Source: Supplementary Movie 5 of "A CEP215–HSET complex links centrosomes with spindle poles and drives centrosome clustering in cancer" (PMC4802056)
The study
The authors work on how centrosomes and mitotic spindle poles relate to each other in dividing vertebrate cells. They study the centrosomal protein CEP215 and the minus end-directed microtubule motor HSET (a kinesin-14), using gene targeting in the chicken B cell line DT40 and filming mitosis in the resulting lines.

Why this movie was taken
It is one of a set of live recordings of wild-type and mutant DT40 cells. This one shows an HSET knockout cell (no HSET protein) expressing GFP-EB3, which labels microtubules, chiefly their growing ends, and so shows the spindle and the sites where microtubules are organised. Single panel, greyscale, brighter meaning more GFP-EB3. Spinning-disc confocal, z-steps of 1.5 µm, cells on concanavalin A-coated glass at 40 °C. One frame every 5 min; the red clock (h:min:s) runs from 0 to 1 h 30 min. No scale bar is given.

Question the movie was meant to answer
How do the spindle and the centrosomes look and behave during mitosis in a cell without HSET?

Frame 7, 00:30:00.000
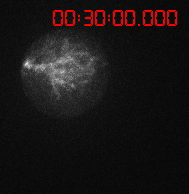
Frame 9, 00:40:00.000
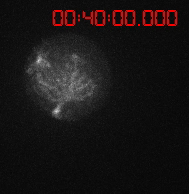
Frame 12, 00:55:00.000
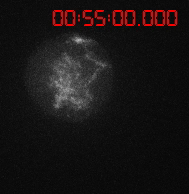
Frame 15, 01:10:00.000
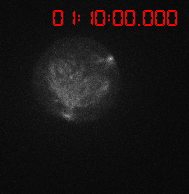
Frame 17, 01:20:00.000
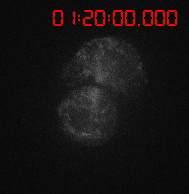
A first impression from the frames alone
A bent bundle may indirectly link the 'detached' centrosome to the spindle's open side and guide its travel. Seen: at 55 min a V-shaped bundle has its vertex at the cortex. One arm runs back toward the unlinked centrosome's neighbourhood and the other toward the spindle. The centrosome then moves along the cortex toward the sector of that vertex, and at 70 min a faint strand extends inward from it. A horn of the spindle points to the same side at 60 min. Inference: the notes treat the bundle as escaped fibres, but it could be a long, bent residual tether, so that connection is weakened rather than lost and the centrosome is being drawn toward the open end as an attempted recapture. A continuous link is not visible in this plane.

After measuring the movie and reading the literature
Bent fibre beside a detached centrosome: link unproven
In one dividing chicken cell lacking the motor HSET, a V-shaped microtubule bundle appears in a single frame near a detached centrosome, but the centrosome was already travelling that way before the bundle appeared, so the movie does not show that the bundle guides it.

When a cell divides, each centrosome normally sits at one tip of the spindle. In this chicken B cell without the motor HSET, one centrosome has come away, and the first reader asked whether a bent microtubule bundle still ties it to the spindle and steers it. The tests that would decide this, a path through the z-stack and a laser cut, cannot be run on this file. Everything below is one cell.

The bundle is real, in 1 of 19 frames. At 55 min a V with its vertex toward the right-hand cortex stands out: the upper arm averages 69 grey levels against 34 and 51 beside it, the lower arm is clear only against its outer side. The short strand on the centrosome at 70 min is also above background, but fades before the spindle.

The link is not shown. The weakest point of the best path between centrosome and upper arm is 53, above the typical random cytoplasmic pair (39) but within their range (95th percentile 57). Five visibly linked cases score 70 to 107. Five minutes later no path is detectable.

The steering claim fails mainly on timing. The centrosome moves round the cell in one direction from 40 min (147 to 34 degrees), at least 15 min before the bundle frame, and the next step is not larger (7.7 against 8.8 px). The other centrosome hardly moves, so spindle rotation is unlikely. Its distance from the spindle grows from 8 to 30 px until 65 min. Against this reading, the last two steps are slightly larger (11.5 px), and in the last frame before anaphase the centrosome nears the vertex's sector and the gap shrinks to 22 px.

Other movies give context, not repetition: 0 of 5 opened show such a V, by eye. In one HSET-null cell stray hooked bundles stick out. In another, a centrosome with a 12 px gap is bridged by a thin straight fibre one frame later, so a gap at one time does not prove lasting detachment. Two CEP215-mutant movies repeat many frames.

The paper captions this movie as loss of spindle focus and complete detachment, shows thin stalks on partly detached centrosomes, and reports that disrupting actin lowers detachment. I found no mention of this bundle or travel. Detached centrosomes in unfocused spindles are known from NuMA loss, and severed fibres re-anchor.

The simplest account is a stray bundle near a centrosome already drifting along the cortex. What moves it is untested. Guidance by brief or out-of-plane contacts remains possible but unlikely.

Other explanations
1. Bent residual tether steering the centrosome (the first reader's reading), about 12%. For: upper arm points roughly toward the centrosome's area; final position, strand and late steps; in 1 other HSET-null cell (Movie 7) a 12.2 px gap is 5.7 px and bridged one frame later, so a gap can close or be out of plane. Against: travel precedes the bundle, the next step is not larger (7.7 px), the gap widens from 17.7 to 30.1 px over the next 10 min, no above-background path in frame 13.
2. The vertex or the frame-11 focus is a second microtubule-organising site (split pole, PCM fragment or acentrosomal focus) and the V is its two arms, about 12%. For: compact focus of near-centrosome brightness at (91,54) in frame 11, close to the upper arm end. Against: gone by frame 13; no centriole or PCM label; the paper found normal PCM organisation in the mutants.
3. Focus or projection effect making an out-of-plane link look broken or bent, about 6%. For: 1.5 um z-steps, and the passages read do not say whether single planes or projections are shown; the lower centrosome is itself not picked up in frames 11-12. Against: the V is sharp and two-armed in its frame.
4. Spindle or cell rotation carrying the centrosome: disfavoured, the lower centrosome stays within 8 degrees.

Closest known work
Nearest: PMC4802056 (opened; source): same cell line, same movie, weakened links reported as 'partial detachment' with visible stalks in fixed cells. Left as new: only a single-frame bent bundle and the measured cortical travel in one cell, neither with a shown cause.
PMC5706958 (opened, passages): NuMA-knockout RPE1 cells have disorganised spindles with detached centrosomes, and cut k-fibre minus ends are no longer carried poleward; different gene, and it follows fibre ends rather than the centrosome.
PMC6635507 (opened, passages): cut k-fibres re-anchor to neighbouring microtubules and return to the pole, slower without IFT88; recapture of fibres after laser cutting, not of a drifting centrosome.
PMC13159102 (not opened, abstract opening only): HSET and CDK5RAP2/CEP215 limit centrosome dispersal in cancer cells.
The searches returned no paper whose title or opening describes a bent bundle steering a detached centrosome; the older Drosophila kinesin-14 papers did not come up, so absence from print is not shown.

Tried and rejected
Minimal-path continuity test with random-pair null and five linked-centrosome positive controls: no complete link from centrosome to bundle or spindle above the 95% null in frames 11-15. The null is broad, because random paths may detour through the bright spindle, so a faint link could be missed. Spindle rotation: disfavoured by the stationary lower centrosome. Duplicate frames or saturation in the main movie: none that matter. The bundle pulling the centrosome in: not supported on timing and on the growing distance, but the final step (30.1 to 22.4 px) goes the other way. Spindle long-axis angles from thresholding varied too much to use. Not possible here: z-stack path, polarity, centriole identity, laser cut.

